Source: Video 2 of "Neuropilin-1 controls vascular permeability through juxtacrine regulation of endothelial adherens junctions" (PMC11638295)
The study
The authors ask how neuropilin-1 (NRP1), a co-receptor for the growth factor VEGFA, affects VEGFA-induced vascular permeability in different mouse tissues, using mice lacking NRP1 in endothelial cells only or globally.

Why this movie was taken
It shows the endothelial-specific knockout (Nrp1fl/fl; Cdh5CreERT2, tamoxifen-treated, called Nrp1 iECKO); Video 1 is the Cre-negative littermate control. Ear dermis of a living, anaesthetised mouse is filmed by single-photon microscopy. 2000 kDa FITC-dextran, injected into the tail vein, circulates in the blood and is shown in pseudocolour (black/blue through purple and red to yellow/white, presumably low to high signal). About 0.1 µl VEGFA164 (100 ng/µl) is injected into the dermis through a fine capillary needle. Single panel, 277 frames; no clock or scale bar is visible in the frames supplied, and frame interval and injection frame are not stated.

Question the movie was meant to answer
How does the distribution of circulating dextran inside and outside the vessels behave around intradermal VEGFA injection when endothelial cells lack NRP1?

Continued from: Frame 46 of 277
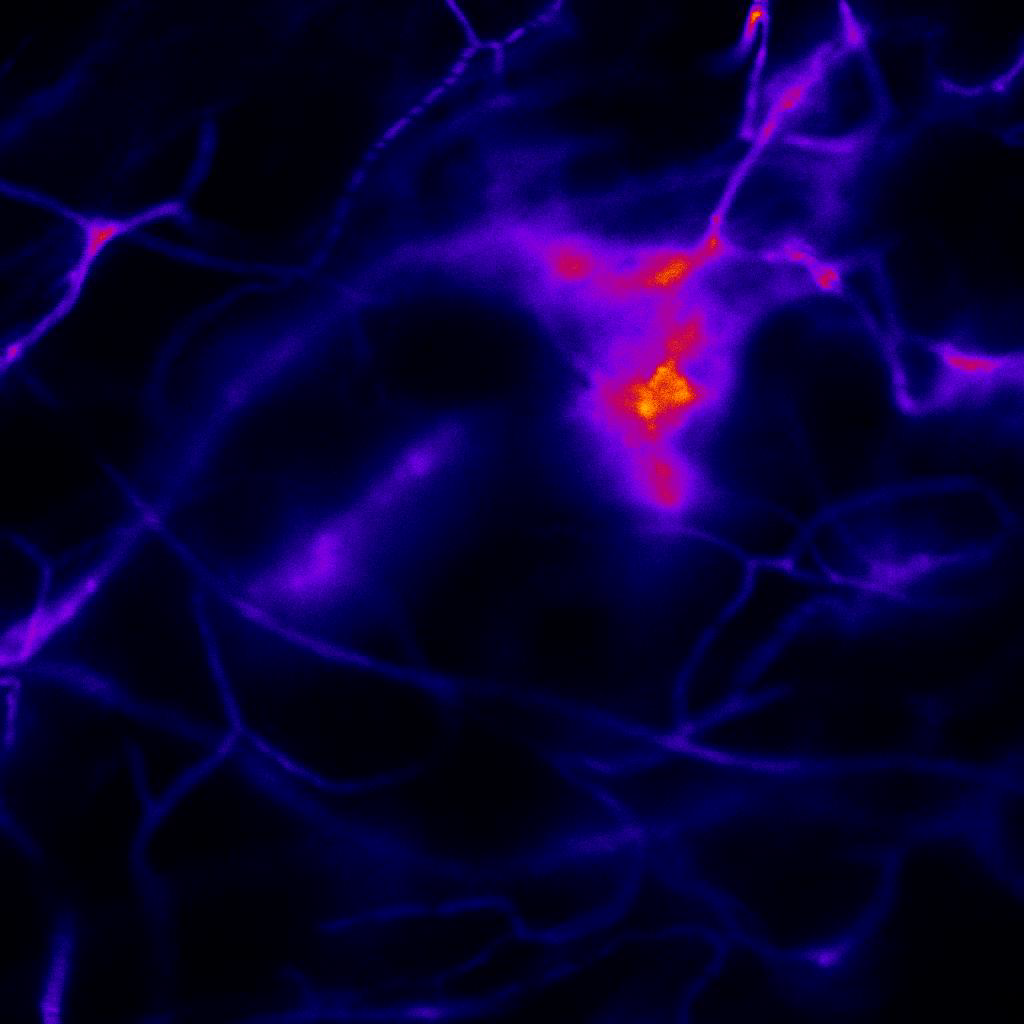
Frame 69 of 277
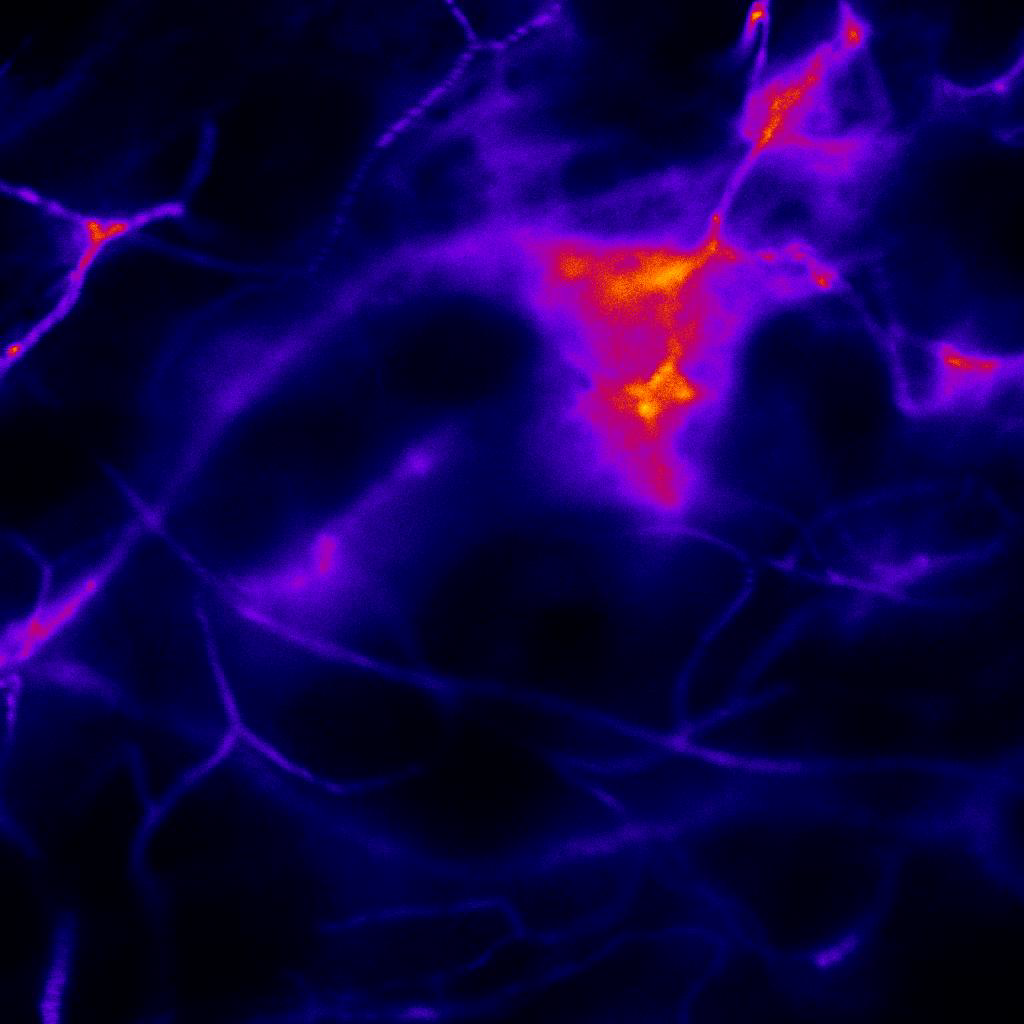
The endothelial barrier is still leaking, and dextran is now evening out within the wedge of tissue it has entered. The spaces between the core and the loop's end fill gradually and the tissue under the loop's end brightens to roughly three quarters of the core's signal, while the core hardly rises. With the display no longer saturated there, that plateau is probably real: local tracer may be approaching its plasma level, or outward spread may balance further entry. The wedge's flanks still stop at the rounded dark areas.

Leakage is also becoming clearer beyond the wedge. The capillary loop above gains a bright haze that fills the space between its branches. Fainter haze rises about twofold in the upper dermis and beside the wedge, and more than twofold along the broad vessel on the left, by spread or from additional openings. Because the core stays almost constant, a uniform gain change cannot explain this, although small focus shifts contribute.

Most vessels in the lowest dermis show no new clouds. Involvement of the loop fits VEGFA acting along connected segments without endothelial NRP1, though local injury remains possible.

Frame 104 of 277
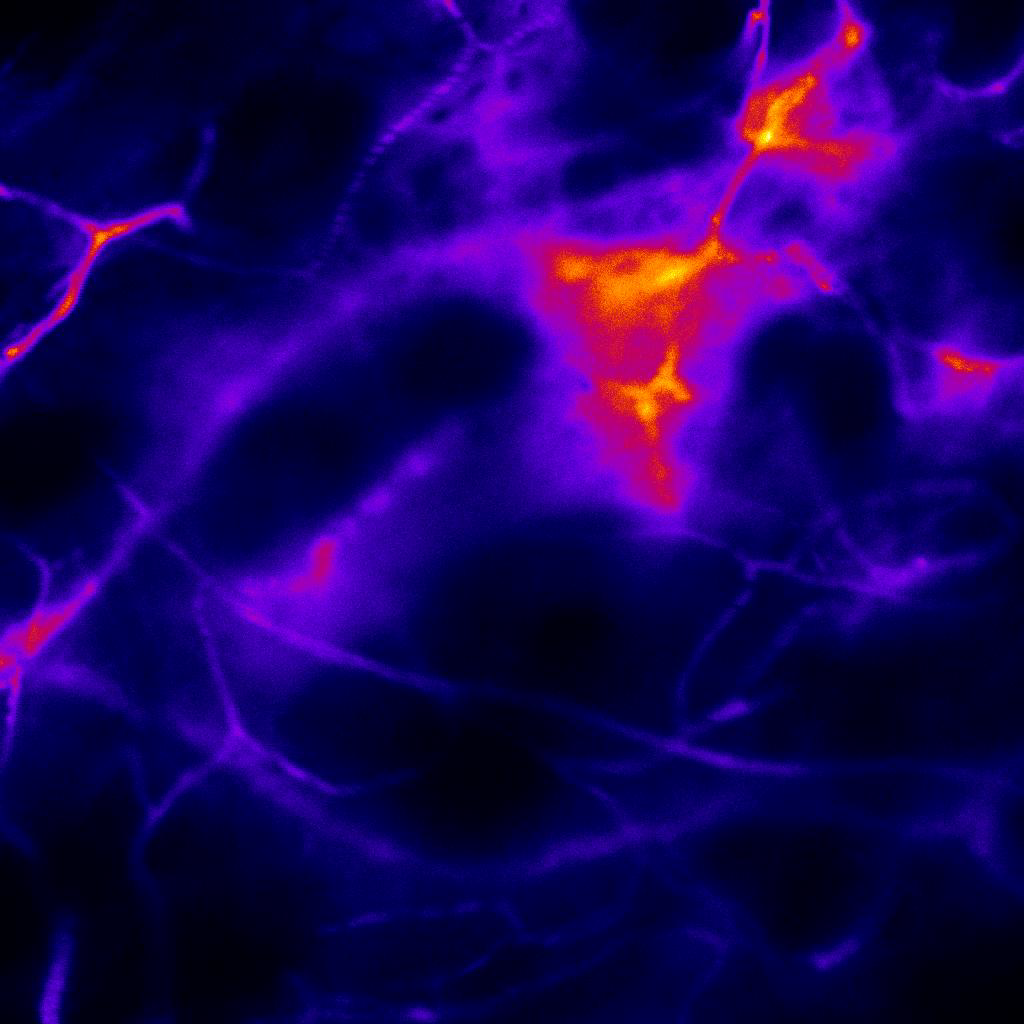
Dextran is still entering the tissue, and the leak is spreading well beyond its first sites, while the oldest pool nears a plateau. The space between the loop's branches brightens by about half until it approaches the wedge. The wedge itself gains only about 15%, and the core on the small branch stays as bright as before, which supports the idea that entry there is now nearly balanced by outward spread, or that local tracer is close to its plasma level.

Haze roughly doubles in the dermis along the broad left vessel and to the right of the wedge, and rises by half in the upper dermis, outlining small dark spots that are probably cells excluding the tracer. Spread from the pools or further openings along these vessels could supply it. The elongated central haze brightens by about a quarter and broadens.

The segment joining loop to wedge also brightens, but so does a distant, sharp-edged capillary on the left, so better lumen filling or focus may add to the loop's rise.

There is no clear resealing or clearance. Without endothelial NRP1 the strongest leakage stays around the loop and wedge, but escaped dextran now reaches much of the upper and left dermis.

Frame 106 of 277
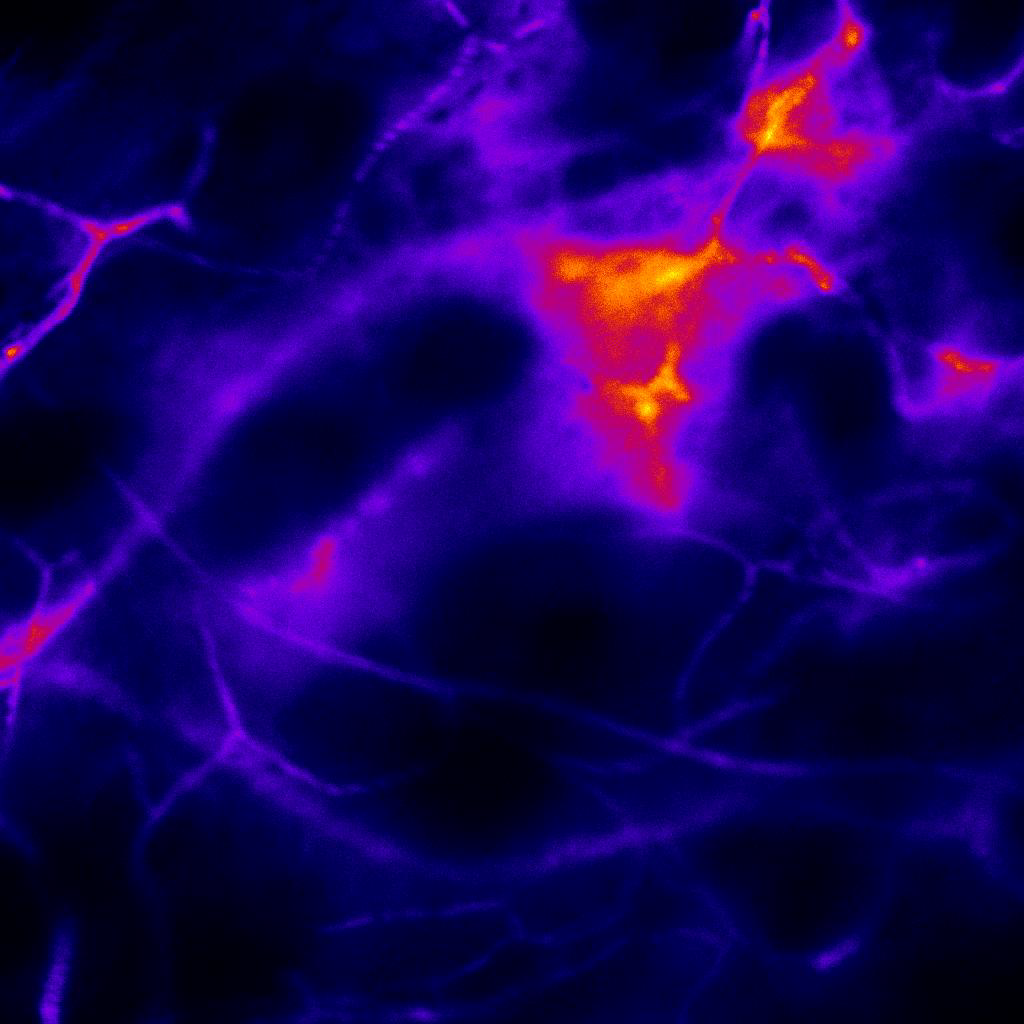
The leak itself did not visibly change over these two frames: the wedge, the tissue around the loop and the elongated central haze keep their brightness and borders. What changes is inside the vessels, where blood is still moving. A short dextran-filled stretch in a small side branch of a lower vessel is gone by the next frame, and the beading in nearby capillaries rearranges. This fits plugs of plasma passing between blood cells, not dextran crossing the wall.

The segment joining loop to wedge and the distant left capillary both dim slightly, while a short vessel beside the loop's end brightens. These opposing shifts argue against a gain change and suggest that the two vessels' earlier brightening was at least partly a passing change in lumen filling or focus. The signal between the loop's branches holds steady meanwhile, so it is more likely escaped dextran. With perfusion continuing, the open sites can still be supplied with tracer, but this interval is too short to measure further leakage.

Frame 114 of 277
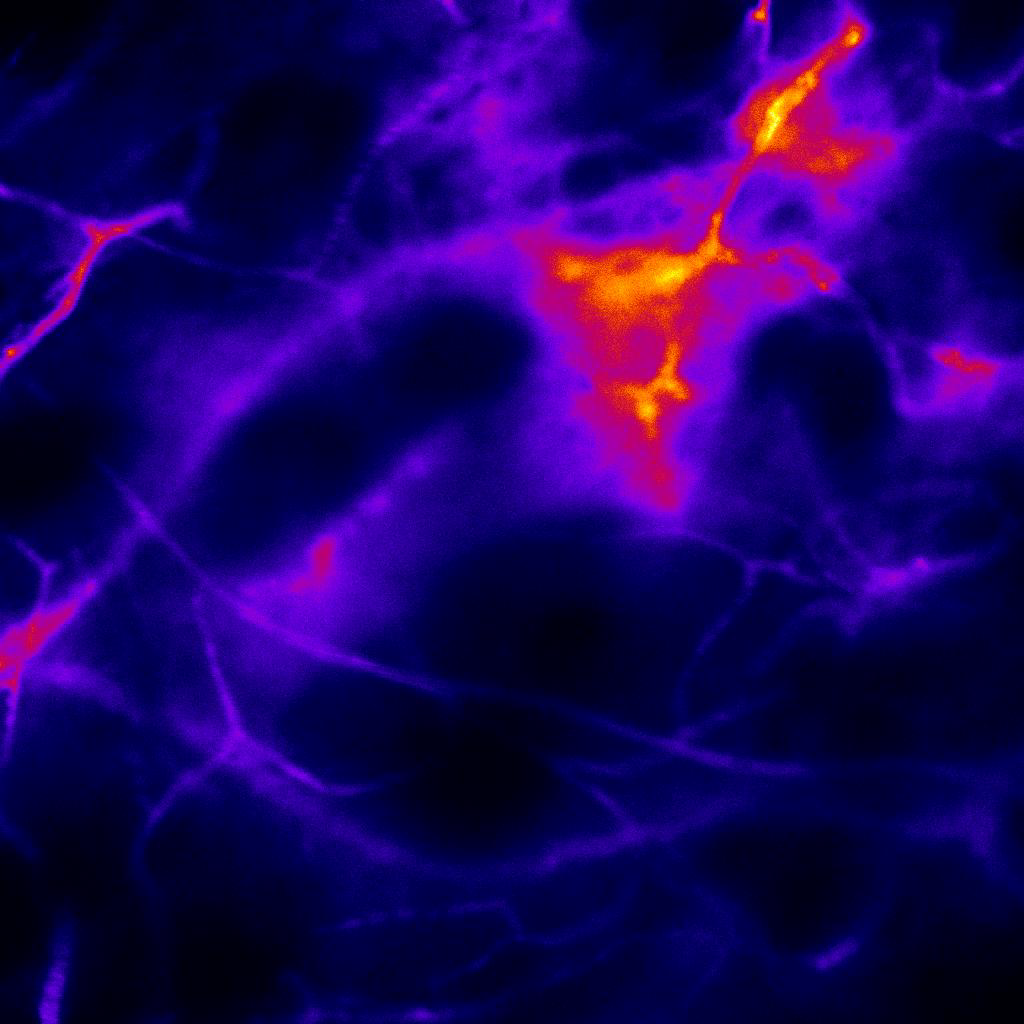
The leak itself probably did not change. The dermis was viewed through several depths, by refocusing or tissue movement, and on return the wedge has nearly its earlier brightness and borders. The brief swings in vessel pattern are therefore not vessels opening or closing.

The excursion shows that escaped dextran spans a thickness of tissue. At one depth, among fine beaded capillaries, the wedge is a dense pool with a streaky texture that may be matrix guiding or excluding tracer. The elongated central haze there broadens into a second pool, brighter than in the usual plane, so most of that leak lies at this depth. A capillary curves around a sharp-edged dark disc at the wedge's tip, supporting a hair follicle or gland, and the patch at the right margin resolves into a curved vessel. At the opposite depth, probably deeper, wide vessels, possibly venules, run toward the loop and across the wedge's top, while the lower wedge and central haze fade.

The broad band leading to the wedge sharpens into one of these vessels, so part of the haze around the loop is probably out-of-focus lumen. The wedge's source may be a small branch joining them, but its opening remains unresolved.

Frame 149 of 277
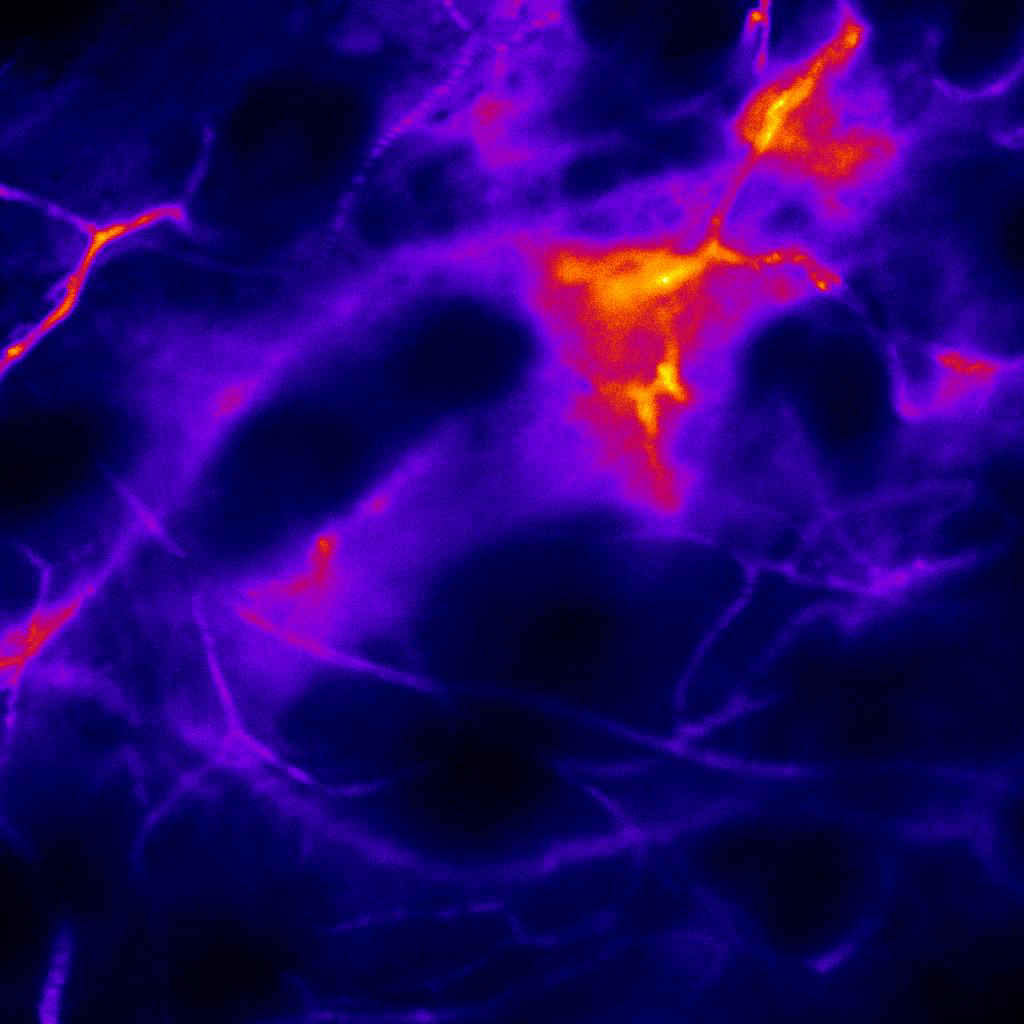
Dextran continues to spread through the dermis while the wedge stays close to its plateau, so tracer is still entering or being carried outward well after injection. Haze in the left dermis, between the broad vessel and the capillary beside it, rises by about half, and fainter haze grows in the upper dermis and to the right of the wedge. The central leak rises by about a fifth: the tissue around a small bright knob brightens and the haze fills in down to the capillary crossing below it. The wedge and core change by only a few percent, so a gain change is unlikely. The left capillary also brightens, so a small focus shift may add to the rise. The knob could be a short stretch of vessel lumen or the leak point itself.

Blood still appears to pass beside this site: a stretch of the crossing capillary fades, refills and is empty again at the end, as expected when blood cells exclude plasma, though a brief stall is possible. Flow could therefore keep supplying tracer.

The wedge's borders hardly move. Without endothelial NRP1, some openings probably remain leaky, with no visible resealing; VEGFA or local injury could sustain them.

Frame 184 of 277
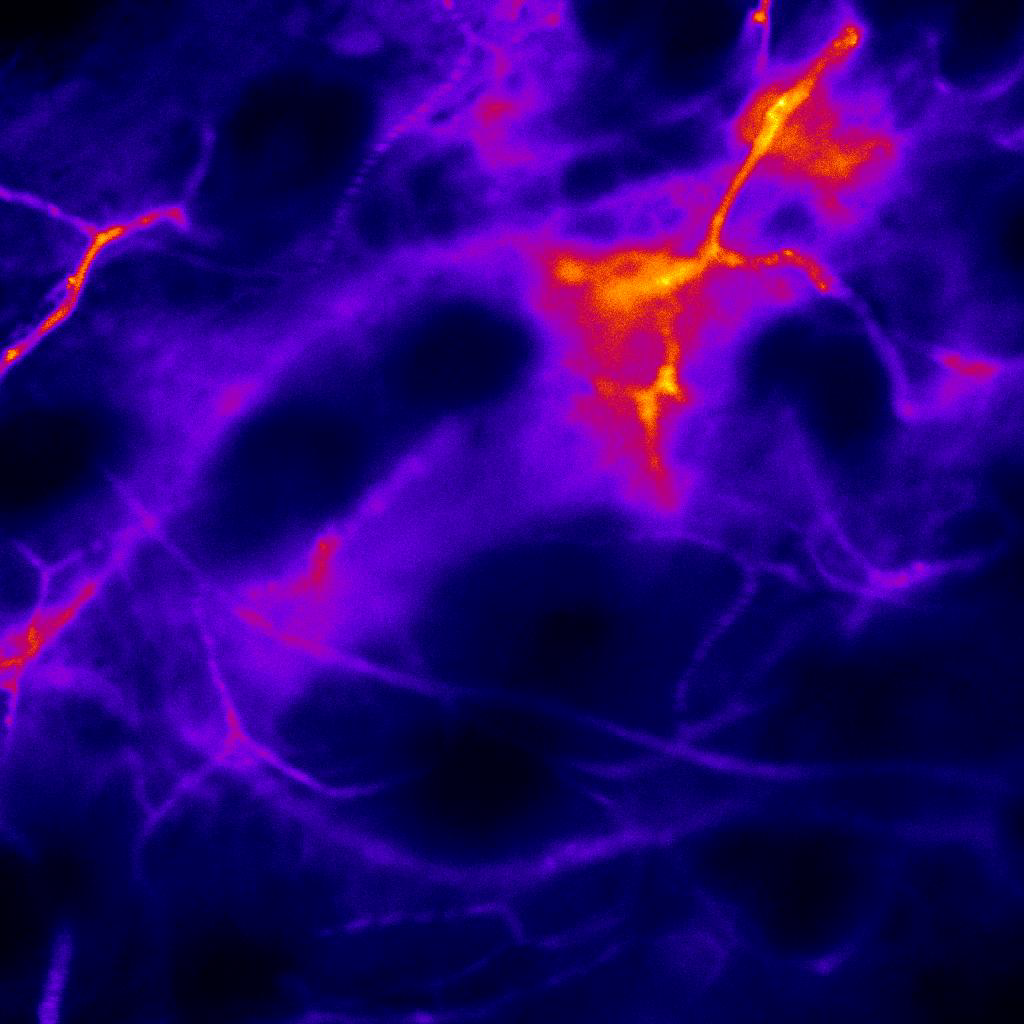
The wedge and central pool have reached a plateau, but dextran still gains slowly elsewhere. The tissue between the loop's branches rises by about a tenth, as do the left dermis and the dermis to the right of the wedge. Faint, streaky haze in the far upper-left dermis strengthens by about 40%, while the wedge falls slightly. That fits tracer moving outward along the matrix, with some continued entry around the loop. Over the whole field the gain is much smaller than earlier in the movie, so entry has slowed or is nearly balanced. Junctions that had resealed could look similar, because escaped 2000 kDa dextran would linger in the matrix; the tracer not clearing does not show that openings remain.

Blood still flows nearby. A short side branch fills with plasma and then dims again, while beading in the neighbouring capillary rearranges as blood cells pass. The segment joining loop to wedge fills out into a brighter, continuous tube, and a capillary curving around the dark disc becomes traceable. Better lumen filling or a small focus shift explains both better than new leakage, since neither gains a surrounding cloud.

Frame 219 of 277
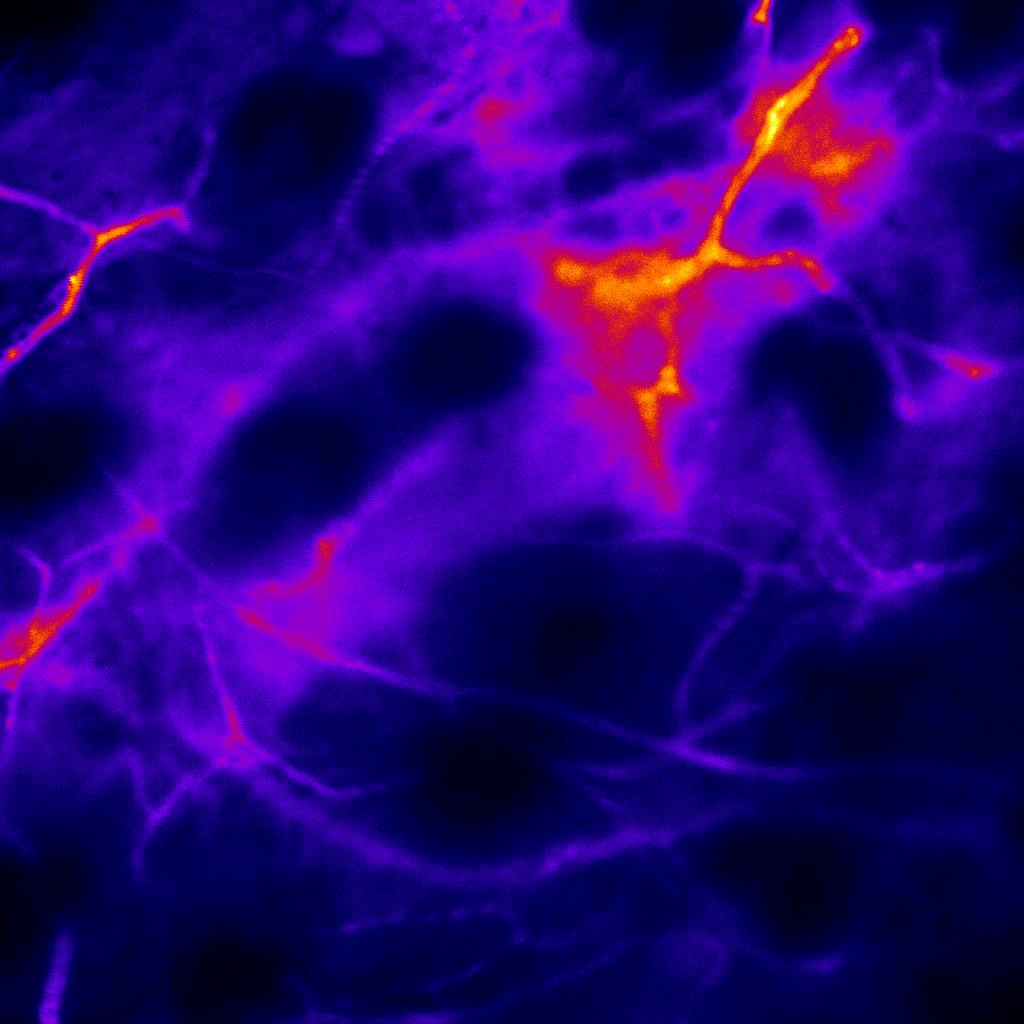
The leak is close to a plateau overall, but escaped dextran is still creeping outward. The wedge and central pool keep almost the same signal and borders, and the tissue between the loop's branches rises by less than a tenth. The far upper-left dermis, well away from the wedge, gains about a quarter, with a streaky texture that may be matrix fibres steering the tracer. Its steady rise fits slow spread better than a focus shift, though focus may add to it. Any remaining entry is roughly matched by this spread, or the openings have resealed and the tracer is trapped in the matrix. A rounded, dimmer patch inside the wedge also persists, so dextran has not evened out completely; cells or dense matrix probably exclude some of it there.

Blood still passes close to the leak. The capillary curving around the dark disc fades into broken segments, refills, then partly dims again without gaining a cloud, as expected when blood cells displace plasma. The patch at the right margin shows a tapered shape joined to fine vessels, which supports it being mostly vessel lumen.

